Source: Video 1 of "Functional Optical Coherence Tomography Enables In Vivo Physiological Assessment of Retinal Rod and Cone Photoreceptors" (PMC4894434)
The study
The authors image the retina of living, anaesthetised adult northern leopard frogs (Rana pipiens) with a custom near-infrared OCT system. They look for intrinsic optical signals (IOSs), changes in light reflectance after a visible light stimulus, and ask which retinal layers they come from.

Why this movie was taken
It is one of two stimulated recordings from the same retinal area, made to test reproducibility; a recording without stimulation served as control. The stimulus was a 10 ms flash of 532 nm light. No dye or label is used. The single panel is an IOS map of a cross-section (B-scan): width is lateral position, height is depth. Colour represents reflectance change; no colour key is given for the movie. Raw images were taken at 100 Hz; the matching figure averages 10 frames (100 ms) per image, but whether the movie does the same, and its frame times relative to the flash, are not stated. The figure's images are 140 × 200 pixels, covering 200 µm laterally × 360 µm in depth; no scale bar is visible.

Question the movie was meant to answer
Does retinal reflectance change around a brief flash, and if so, at what depth, when and in which direction?

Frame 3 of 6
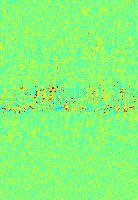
The photoreceptor layer of the living frog retina changes abruptly here. In the two preceding frames this depth was among the quietest of the cross-section; now strong reflectance differences fill one band across it, about six times the earlier spread, while the inner retina rises only slightly above noise. The quiet frames probably helped form the reference image, which would calm them somewhat, but not enough to explain so large a step in one layer.

Rods and cones absorb photons in outer segments packed with opsin-bearing discs, facing the retinal pigment epithelium. Light activates opsin, then transducin and phosphodiesterase; cGMP falls, cation channels close and glutamate release drops, passing the signal to bipolar and ganglion cells. The flash is not marked, but such a sudden, layer-confined onset fits a fast photoreceptor response, for example outer-segment shrinkage or disc and protein rearrangement; other work finds that frog rod outer segments shorten in light (PMC9013890). A sudden movement limited to this strongly scattering layer could also produce it.

If the movie shares the figure's scale, the band is about 50–60 µm thick, close to the length of a frog rod outer segment, about 50 µm (PMC3380658), so it is probably that layer. Changes of both signs sit side by side, one clearly outnumbering the other, and they are densest along the band's probable outer edge.

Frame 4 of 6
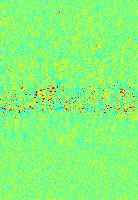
The photoreceptor layer holds its new scattering state and strengthens it. Nearly nine in ten of its strong spots keep their place and sign, and about a third more reach that strength, mostly where a weaker change was already present. The response is therefore deepening at existing sites more than recruiting untouched ones. Such persistence rules out random flicker, and it far exceeds what a shared baseline image imposes on the tissue-free depth below. A lasting shift of the tissue could still produce it.

If this is a light response, a sustained change in the outer segments would fit, such as slight shrinkage or rearrangement of disc membranes and their proteins after opsin activates transducin. Tiny movements of neighbouring scatterers can raise reflectance at one point and lower it at the next, which would explain the mixed signs.

The inner retina changes far less, but its weak pattern is partly retained from the previous frame instead of fully reshuffling. This could be slow tissue drift or a weak signal from its neurons.

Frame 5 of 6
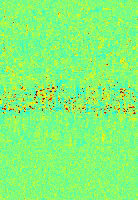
The photoreceptor layer is approaching a plateau: its altered scattering still grows, but more slowly than in the previous step. Nearly nine in ten strong spots keep their place and sign, and their number rises by about an eighth, mostly as weaker changes strengthen. Nothing fades as a whole, so no recovery is under way. Photoreceptor signalling can outlast a 10 ms flash, and frog rods are known to recover slowly.

Such stability argues against fast, ongoing movement from pulse or breathing, which should keep rearranging the pattern. If the flash has come, outer segments could be holding a slightly changed shape or disc spacing. A lasting displacement of the layer, whether driven by light or passive, would look similar.

The inner retina is also becoming less quiet. Its scattered changes grow slowly, several sites recur from the previous frame, and a few appear just inside the photoreceptor band. They remain far weaker than the band and form no advancing front. Slow tissue drift is a simple explanation; a slow neural signal is possible, as other work reports inner-retinal reflectance changes of uncertain source after light (PMC9013890).

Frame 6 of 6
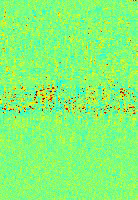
The photoreceptor layer ends the series on a plateau, with almost the same number of strong spots, nearly all in the same place and with the same sign. If this is a light response, it shows no recovery yet. In rods, shut-off is known to require rhodopsin phosphorylation and arrestin binding, transducin deactivation and restored cGMP, but scattering need not follow that electrical time course. The inner retina, by contrast, keeps accumulating weak, partly recurring changes. This gradual course differs from the band's sudden start and fits slow drift or a separate, slower inner-retinal signal.

At the figure's scale, most strong spots span only one or a few picture elements, a few micrometres at most, smaller than the roughly 6 µm width of a frog rod outer segment (PMC3380658). That grain may be set by optical speckle, so it cannot show whether parts of a rod or whole rods changed.

The movie therefore places the strongest change in the probable photoreceptor layer, with an abrupt start between the second and third frames followed by strengthening and persistence. The unmarked flash is the likely trigger, but an unstimulated recording is needed to exclude passive displacement.

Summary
The frog retina turns light into neural signals when rod and cone opsins activate transducin and phosphodiesterase. cGMP falls, cation channels close and glutamate release drops. Such activity may also shift membranes, proteins or water enough to change near-infrared scattering. In frames 1 and 2 the map is quiet at every depth. Between frames 2 and 3, strong changes suddenly fill one band, probably the photoreceptor outer segments. In frame 4 the band keeps most of these sites and about a third more become strong; in frame 5 growth slows, and in frame 6 it reaches a plateau without recovery. The inner retina changes much less, but its weak, partly recurring signal grows through frames 3–6. Frames 1 and 2 probably contribute to the baseline, yet baseline subtraction explains neither the size of the step nor its confinement to one layer. A lasting rearrangement of outer-segment membranes fits best; a passive displacement of the layer is not excluded.

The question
The movie largely answers it. Depth: the strongest changes stay in one band about 50–60 µm thick at the figure's scale, near the roughly 50 µm length of a frog rod outer segment (PMC3380658). Structural movies from the same study show a bright outer-retinal slab below thinner layers, supporting a photoreceptor source, though none is matched to this recording. Timing: onset lies between frames 2 and 3, then the change strengthens and persists; the flash is unmarked, so latency in milliseconds cannot be given. Direction: both signs occur, but the one toward the red end of the map is several times commoner. Without a colour key it is only probably an increase, and normalisation or video compression may exaggerate the imbalance. Cause: the repeat also starts abruptly at frame 3 in the same band, and a recording lasting up to 7 s shows no clear recovery. This makes a triggered event likely. A recording titled as a dark condition starts similarly, but its title does not say whether light was flashed, so it cannot serve as the unstimulated control.

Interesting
First, strong changes are densest along the band's probable outer edge in frame 3, with a second concentration near its inner edge; by frame 6 the two edges are more nearly equal in strength. Outer-segment tips, the pigment epithelium or the inner–outer segment junction may contribute, or these interfaces may simply scatter more. I am confident of the pattern, but not its source. Registered structural OCT, with changes normalised to baseline intensity, would test this.

Second, active sites cluster in patches a few tens of micrometres wide, and the patches persist in frames 3–6, although sites fill much of the band by the end. Neither the individual spots nor the patches recur clearly in the repeat, so fixed anatomy or shadowing by overlying tissue is a weak explanation unless the imaged plane moved. Groups of photoreceptors could differ in response or alignment, but my confidence in a cellular cause is low. Repeated flashes with cell-resolved imaging of the same area would test it.

Third, the inner retina's weak sites increase from frame 3 to frame 6 and recur between neighbouring frames far more often than chance. A shared baseline alone would not make them grow. Slow tissue drift is the simplest explanation; vessels or a slow neural signal, as reported elsewhere (PMC9013890), are possible. Angiography and blocking photoreceptor-to-bipolar transmission would separate these.

